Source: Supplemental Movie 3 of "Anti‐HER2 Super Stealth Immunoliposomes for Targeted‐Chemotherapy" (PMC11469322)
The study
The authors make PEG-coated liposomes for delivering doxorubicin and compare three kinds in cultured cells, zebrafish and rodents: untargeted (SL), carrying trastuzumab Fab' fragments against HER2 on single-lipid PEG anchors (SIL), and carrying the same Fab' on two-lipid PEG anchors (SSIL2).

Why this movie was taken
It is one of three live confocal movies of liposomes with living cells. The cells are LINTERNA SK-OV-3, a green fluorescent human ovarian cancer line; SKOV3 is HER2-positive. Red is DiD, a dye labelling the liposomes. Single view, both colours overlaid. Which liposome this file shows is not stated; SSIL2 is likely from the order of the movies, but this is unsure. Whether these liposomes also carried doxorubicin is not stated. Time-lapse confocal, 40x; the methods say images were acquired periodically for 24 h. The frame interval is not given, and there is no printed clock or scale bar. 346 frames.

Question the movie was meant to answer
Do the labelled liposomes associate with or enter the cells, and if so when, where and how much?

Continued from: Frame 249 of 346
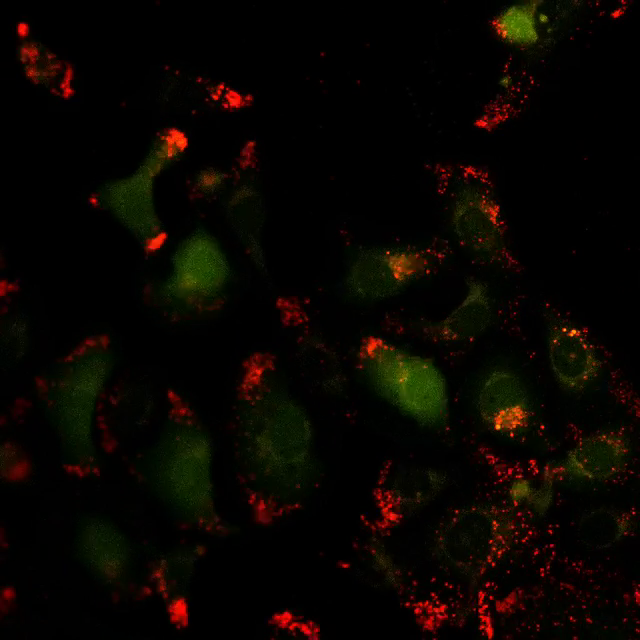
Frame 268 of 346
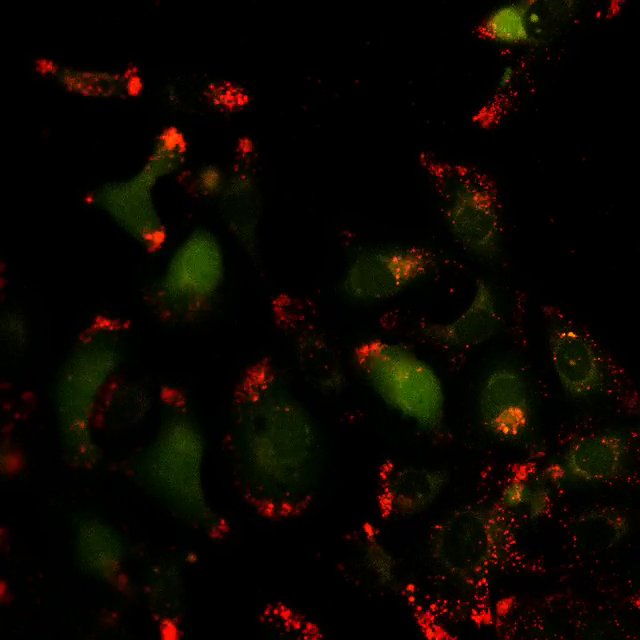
The reporter-poor cell at the upper left rebuilds its polarity, carrying its liposomes into each protrusion it makes. It first rounds up with DiD on one side, then spreads into a triangle with clusters at all three corners. One corner withdraws late, leaving a two-ended cell with scattered puncta between the poles. Competing protrusions, one losing its adhesion, would explain this. It behaves as a whole motile cell, which argues against a fragment here.

The neighbouring triangular cell barely moves yet keeps DiD at its three tips, so liposomes can sit at tips without ongoing migration. Membrane flow toward stable adhesions or trapped endosomes are both possible.

Below the bright upper cell, the dim cell clears its former tail and gathers puncta in the newer margin, supporting reversed polarity. The broad lower-central cell rounds its base, spreading a DiD clump into an arc; small reporter-free spots in its cytoplasm may be vacuoles. The compact juxtanuclear mass still holds, and nuclei stay clear.

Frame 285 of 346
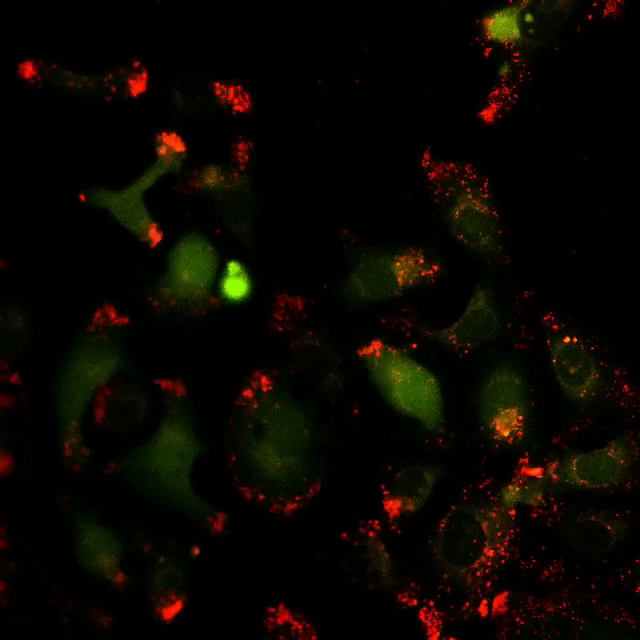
A very bright, rounded reporter-positive body with a small bud drifts in and lands beside the oval cell on the left. One frame before it lands it overlies the triangular cell's upper tip, far from its resting place, and earlier it is absent. It is therefore a floating detached cell or large fragment, not one that rounded up here. Its shape suggests blebbing, which would fit dying, but one view cannot show when or why it detached. Its signal has only the proportions of the reporter itself, with no obvious DiD, so it gives no evidence of liposome toxicity.

The attached cells keep stretching. The upper-left reporter-poor cell lengthens as its outer pole advances, and its mid-body thins and loses most puncta while both poles stay loaded. The triangular cell gradually narrows its body and long arm yet keeps DiD at all three tips, further supporting retention at adhesive ends. Right of the broad lower-central cell, a small dim cell packs its marginal band into one corner clump, probably by edge retraction or cortical flow. The compact juxtanuclear mass holds, and nuclei stay clear.

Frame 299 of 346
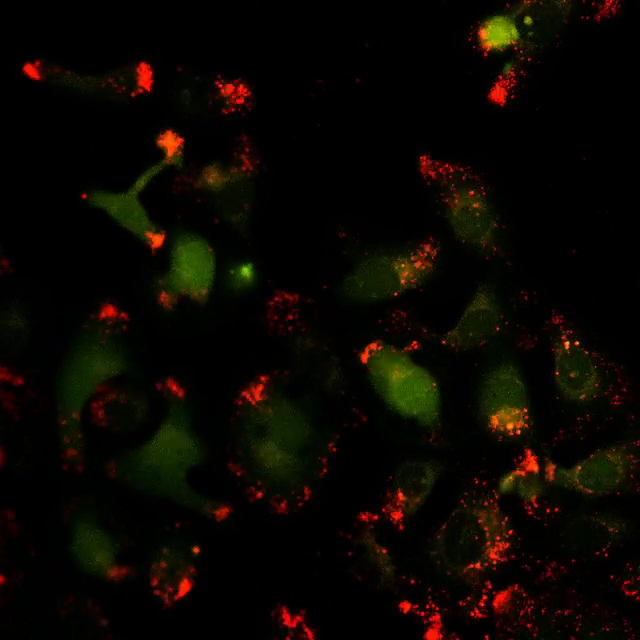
The detached reporter-bright body loses most of its signal, probably because its membrane fails and soluble reporter leaks out. It tumbles beside the oval cell, touches it, then dims abruptly within a few frames to a small bright remnant with a faint halo. Late lysis of a dying cell fits, but a floating body leaving the focal plane could look the same. The remnant sits apart from the oval cell, so I see no engulfment, and still no obvious DiD links it to liposome toxicity.

The oval cell gathers its basal puncta toward two corners. The triangular cell's arm thins to a strand while its tip load packs into a ball, again showing retention at an attached end. Below the bright upper cell, the neighbour's DiD-studded process shortens toward that dim neighbour's body, consistent with retraction. In the small bottom cell, one polar clump scatters around the body, so clustering is reversible. The compact juxtanuclear mass flattens but holds, and nuclei stay clear.

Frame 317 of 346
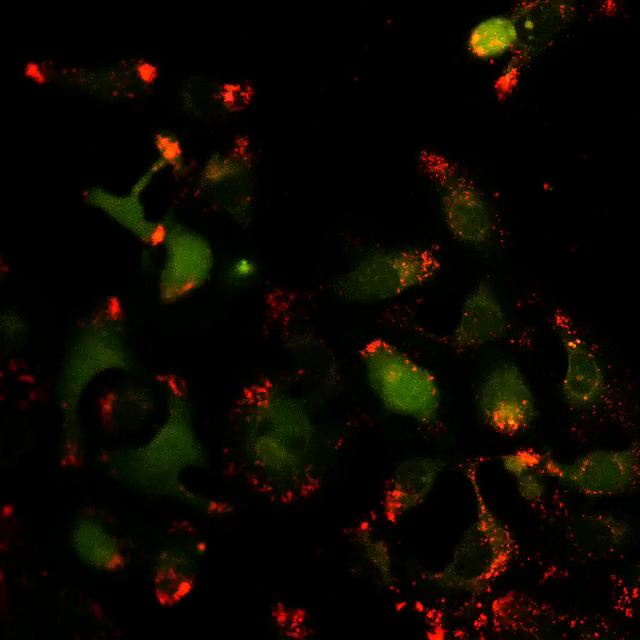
The large dim cell at the lower right draws in its flanks and leaves a thin, liposome-studded strand between its body and an old attachment. Its upper margin already reached the small two-lobed reporter-positive body beside the compact-mass cell. As both sides curve inward, that broad margin narrows to a neck, then to a long strand with DiD beads along it, and its end slips off the body. A row of puncta still links the strand's end to that body's DiD clump as a side branch. Retraction of a lamella anchored at a few points, under actomyosin tension, explains this better than fresh extension. The beads could be endosomes trapped in the strand or surface liposomes on its membrane; most DiD stays in the crescent beside the nucleus.

In the bright central cell, the polar clump tightens while separate puncta line the adjoining margin, and the oval cell's two corner groups merge into a basal band. The bright upper cell now shows puncta across its rounded body, still without dividing. The compact juxtanuclear mass becomes a rounder cap but holds, consistent with retained endosomes and lysosomes. Nuclei stay clear.

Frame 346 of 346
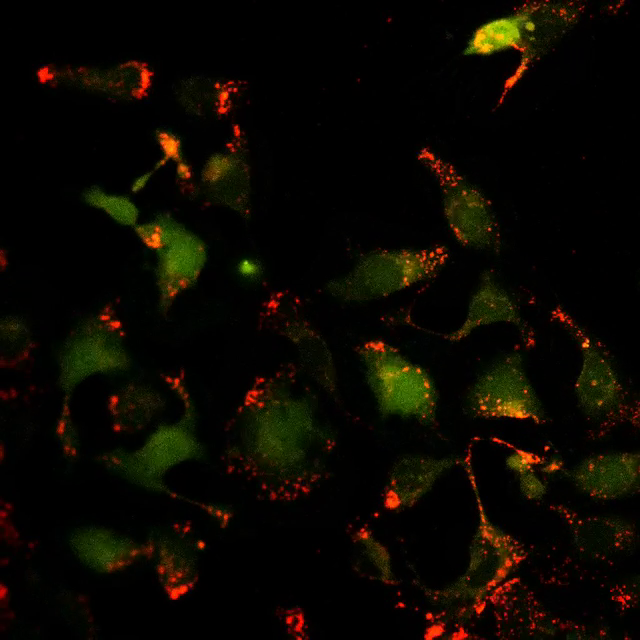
The cells end the movie still moving and still holding DiD. The cell with the compact juxtanuclear mass broadens and straightens its lower edge, and the mass opens into separate puncta and a band along that edge. Endosomes could spread with the cytoplasm or surface clusters with the membrane; many cells also become brighter and sharper now, so a change of focus may contribute. Nearby, the studded strand's side branch, already touching the two-lobed body's DiD clump, lengthens and bows into an arch beneath the broadening cell while the clump shrinks to a wedge. Bowing argues against simple tension along the branch; it may be slack or held by neighbours.

The triangular cell's thin arm parts, its stub contracting toward the loaded tip. The tip stays put with its DiD, so cells can probably shed loaded fragments. The cluster at its lower tip now lies within the oval cell's corner, and may have belonged to that cell.

Overall, liposomes associate early, build up until about halfway and persist, unevenly and mostly peripherally, with nuclei clear. Entry is likely for some juxtanuclear puncta, but HER2 dependence and drug release remain untested here.

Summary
SK-OV-3 cells collect DiD-labelled liposomes and rearrange them as they crawl, stretch and contract. Times are frame numbers. Two companion movies of the same length carry a clock at 4 min per frame; if this one matches, it spans 23 h. At frame 1, cells show only faint perinuclear grain. Puncta multiply by 34, some form juxtanuclear groups by 61, and most cells in view are loaded by 123, unevenly. Loading does not stop there: DiD in the field's interior rises by roughly two thirds from 123 to 183, then stays nearly level, with a small later rise. Throughout, cells move what they hold: clusters travel with retracting processes (102), spread with lamellae (141), and occupy front or rear poles (176–268). Coherent travel shows firm attachment or internalisation. Probable mechanisms are receptor binding and clustering, cortical flow, edge retraction, and endosome transport toward the centrosome.

The bright upper cell recoils abruptly between 219 and 222, carrying its DiD band with it, and does not divide. A detached reporter-bright body drifts in at 284–285 and dims by 299. Most cells stay attached and motile. One juxtanuclear group, present by 61, stays compact until about 317, then opens by 346. Some of that opening could be a focal change, since many cell bodies brighten and sharpen then. Nuclei stay clear of obvious DiD.

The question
The movie answers partly. Association is clear: puncta are absent at frame 1, evident at 34, widespread by 123, and the load keeps rising to about 183. They lie mostly at margins, processes and poles, with some beside nuclei. Entry is likely but unproven. The best evidence is the compact juxtanuclear group (123, 183, 249) and a settled aggregate that moves from outside a dim cell's visible cytoplasm to its nucleus (102–156), breaking up as it goes. A single plane cannot separate endosomes from liposomes above or below the cell, and no membrane or lysosome marker is shown. The compact group also carries reporter-channel signal that equally bright peripheral clusters mostly lack. This could mark another compartment, but the settled aggregate begins to gain it before reaching the nucleus; blue-shifted dye is an alternative, as photoconversion is known for other dyes (PMC11543600). Amount varies greatly between cells. DiD follows lipid, so it reports neither intact liposomes nor doxorubicin.

The companion movies end with about one fifth and one fiftieth of this DiD signal, so uptake probably depends on the formulation. Their liposomes are not labelled and matched settings are not stated, so HER2 dependence is suggested, not shown. Elsewhere, HER2 resists endocytosis and cross-linking trastuzumab drives it inside (PMC7097966), which fits the slow, mostly peripheral pattern.

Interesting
1. Liposomes gather at cell tips. The triangular cell keeps DiD at its corners from 123 to at least 285, while barely moving. HER2-rich protrusions, membrane flow or trapped endosomes could explain this. I am confident of the pattern, not the cause. Test with labelled HER2, a surface-quenching or acid wash, and actin inhibitors.

2. Cells may shed liposome-loaded pieces. A torn strand leaves a loaded remnant by 141, which later appears to move with another cell's rear (244). By 346, the triangular cell's arm has parted, leaving a loaded tip. Shed pieces could pass lipid label to neighbours. Separation is fairly convincing, though a thin out-of-plane link is possible; transfer is tentative. Test with z-stacks, a membrane marker and co-culture with unlabelled cells.

3. Loading differs between neighbours: several reporter-poor cells carry dense DiD, while a bright central cell first gains a clear patch around 100. That patch has twice the DiD-to-reporter ratio of its cytoplasm, so it is not reporter bleed-through. HER2 level, cell spreading or cell cycle could contribute; reporter level may only reflect cell thickness. Confidence is low to moderate for the cause. Test with single-cell DiD quantification against HER2 staining and cell volume.

